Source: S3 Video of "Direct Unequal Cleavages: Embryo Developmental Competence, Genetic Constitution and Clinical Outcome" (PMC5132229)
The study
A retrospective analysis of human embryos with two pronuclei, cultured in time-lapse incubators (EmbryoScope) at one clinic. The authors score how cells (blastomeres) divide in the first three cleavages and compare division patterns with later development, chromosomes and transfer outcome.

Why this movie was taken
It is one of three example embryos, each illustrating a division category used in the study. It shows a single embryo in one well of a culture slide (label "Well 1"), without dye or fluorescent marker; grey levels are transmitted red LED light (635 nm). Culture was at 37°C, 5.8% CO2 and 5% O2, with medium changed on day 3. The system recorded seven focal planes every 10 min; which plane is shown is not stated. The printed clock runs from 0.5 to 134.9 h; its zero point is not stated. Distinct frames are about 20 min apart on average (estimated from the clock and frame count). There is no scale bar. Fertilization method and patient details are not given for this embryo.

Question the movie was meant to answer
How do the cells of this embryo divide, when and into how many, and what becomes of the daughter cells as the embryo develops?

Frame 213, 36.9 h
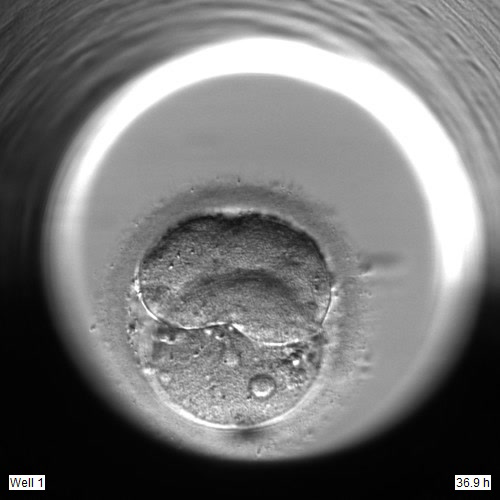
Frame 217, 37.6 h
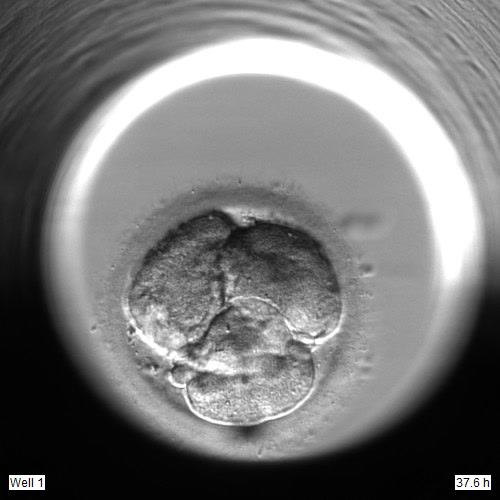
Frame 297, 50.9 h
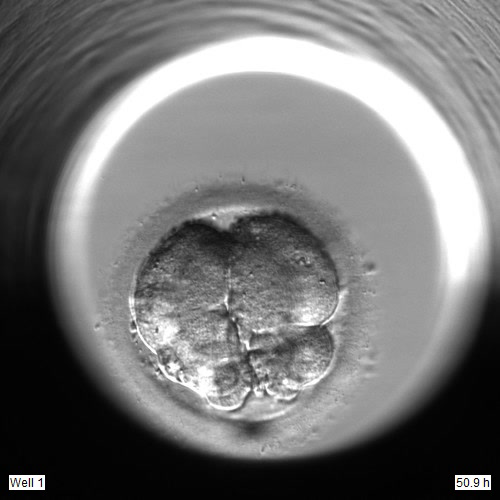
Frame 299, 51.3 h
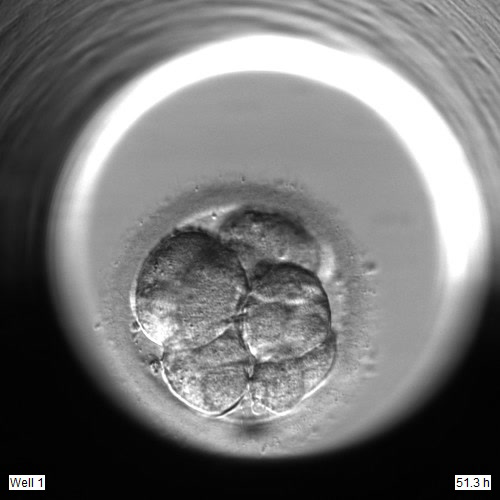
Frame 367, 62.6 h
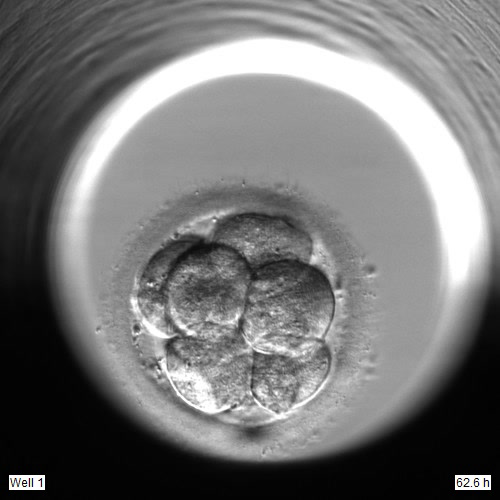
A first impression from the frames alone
The lineage with conspicuous inclusions also has the irregular third cleavage and probably supplies the excluded cell. Seen: one two-cell blastomere gains rounded inclusions from about 28.9 h. Its lineage breaks into unequal parts at 50.6-50.9 h, then shows two smooth cells at 51.3 h. A granular cell is left outside at that lineage's position at 88.4 h. Inference: an early defect, either in cytoplasmic quality or in nuclear number, could link the three events, with exclusion removing its products. A three-way division is possible but unresolved. The links rest on position through overlapping cells.

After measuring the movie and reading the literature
Excluded cell traced to the misdividing lineage
In this one IVF embryo, a cell born in an irregular third division shows no further division for about 37 hours and is then left outside the compacting embryo, as the authors' own caption broadly says; round bodies seen two divisions earlier disappear before that and cannot be shown to be the cause.

What could not be tested comes first. There is one embryo, one focal plane and frames 20 min apart. The number of daughters, the nature of the round bodies and any causal link are therefore open.

The first reader's sightings are real. Granular, blebby material appears over the lower two-cell blastomere, beside the first-cleavage plane, from about 25.3 h. A round body is present by 27.9 h. A template match rises from about 0.5 to 0.7-0.9 and falls back at frame 215, against 0.4-0.6 in the upper cell. The body is still sharp at most 0.7 h before its cell has cleaved, whereas the upper cell's nucleus-like patch fades about 1.7 h before cleavage. That makes an extra nucleus less likely than a vacuole or trapped surface bleb, on a comparison of one with one. The bodies vanish at the second cleavage and both daughters look smooth, so nothing visible carries the supposed defect forward.

At 50.6-50.9 h only the late-lineage group breaks into unequal lobes; both upper cells are intact. From 51.3 h the bottom-right cell was followed through 111 of 111 steps to the granular cell outside the morula at 88.7 h, with correlation never below 0.71. On 8 tracks of cells that visibly divide, the same tracker fell below 0.65 in 7 and to 0.70 in one. That last value speaks against using the number alone: the excluded cell reaches 0.71 at frame 491. The images there show its neighbour dividing and its own outline unbroken. The absence of division is thus a visual result supported by the track. The bottom-left cell cannot be followed beyond 311-313, so the claim covers one excluded cell, not the lineage.

The source paper already has the main point. This movie's legend calls it a direct unequal third cleavage with nine cells and daughters partly extruded at 6 o'clock; the text says such daughters usually arrest and are excluded, possibly as self-correction. All main and supplementary figures are population charts without this embryo. S2 shows the same kind of exclusion; S1 ends uncompacted. The nearest other paper found vacuole-bearing cells left out of compaction in 480 of 600 embryos, but there the excluded cell itself held the vacuole.

What remains is small: the lineage of origin, the transient bodies and the 37 h interval. Bodies and misdivision would fall in the same one of two lineages half the time by chance.

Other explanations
A. The large body is an extra nucleus. For: right cycle, round, gone at division; the paper links multinucleation to DUC (15.0% vs 6.3% at two cells). Against: still sharp at frame 213, at most 0.7 h before its cell has cleaved, whereas the upper cell's nucleus-like patch fades about 1.7 h before cleavage; a comparison of 1 body with 1 nucleus. About 15%. The cell's own nucleus was not found, so multinucleation of that cell is not excluded. B. Vacuoles, or blebs and fragments trapped at the surface near the cleavage plane. For: origin in granular material there; all vanish together as the cell reshapes at 215. About 75% together, not separable in one plane; loss by focus change is also possible. C. Refractile body: formed only in oocytes and persistent (PMC7571684), unlike this; under 5%. D. Excluded cell descends from the upper lineage: opposed by intact upper cells at 297 and the track from 299; about 10%. E. Rough two-way division with fragments: fits the two smooth bottom cells; about 20%, lowered by the authors' nine-cell score. F. Chance: with 1 embryo and 2 lineages, the bodies fall in the misdividing lineage half the time by chance; not excluded.

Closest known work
Nearest is PMC5132229 itself (passages opened): same embryo, same irregular division and partial extrusion; left as new are only the lineage of origin, the transient bodies and the undivided interval. Nearest other paper for bodies plus exclusion, PMC9627164 (passages opened): vacuole-bearing blastomeres of days 3-4 were left out of compaction in 480 of 600 embryos; there the excluded cell itself holds the vacuole, here the bodies are gone two cell stages earlier. PMC5575028 (passages opened): excluded cells carry chromosome losses expected from abnormal mitosis; no round bodies. PMC10772106 (passages opened): embryos with anomalous early cleavage all gave partly compacted morulae; first or second cleavage. PMC11151110 (passages opened): progeny of the first two-cell blastomere to divide supply more epiblast; no exclusion in the passages read. PMC7571684 (passages opened): persistent refractile bodies as lineage markers.

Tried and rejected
Local-contrast maps did not isolate the body because shading dominates; replaced by template matching. The template came from frame 211, which favours nearby frames; appearance and loss were checked by eye. The bottom-left track failed, so no fate is claimed for it. A correlation threshold as proof of no division was rejected: it missed 1 of 8 known divisions at the level reached by the excluded cell. A nine-cell count was abandoned because of overlap. Exclusion of the whole late lineage is not supported.

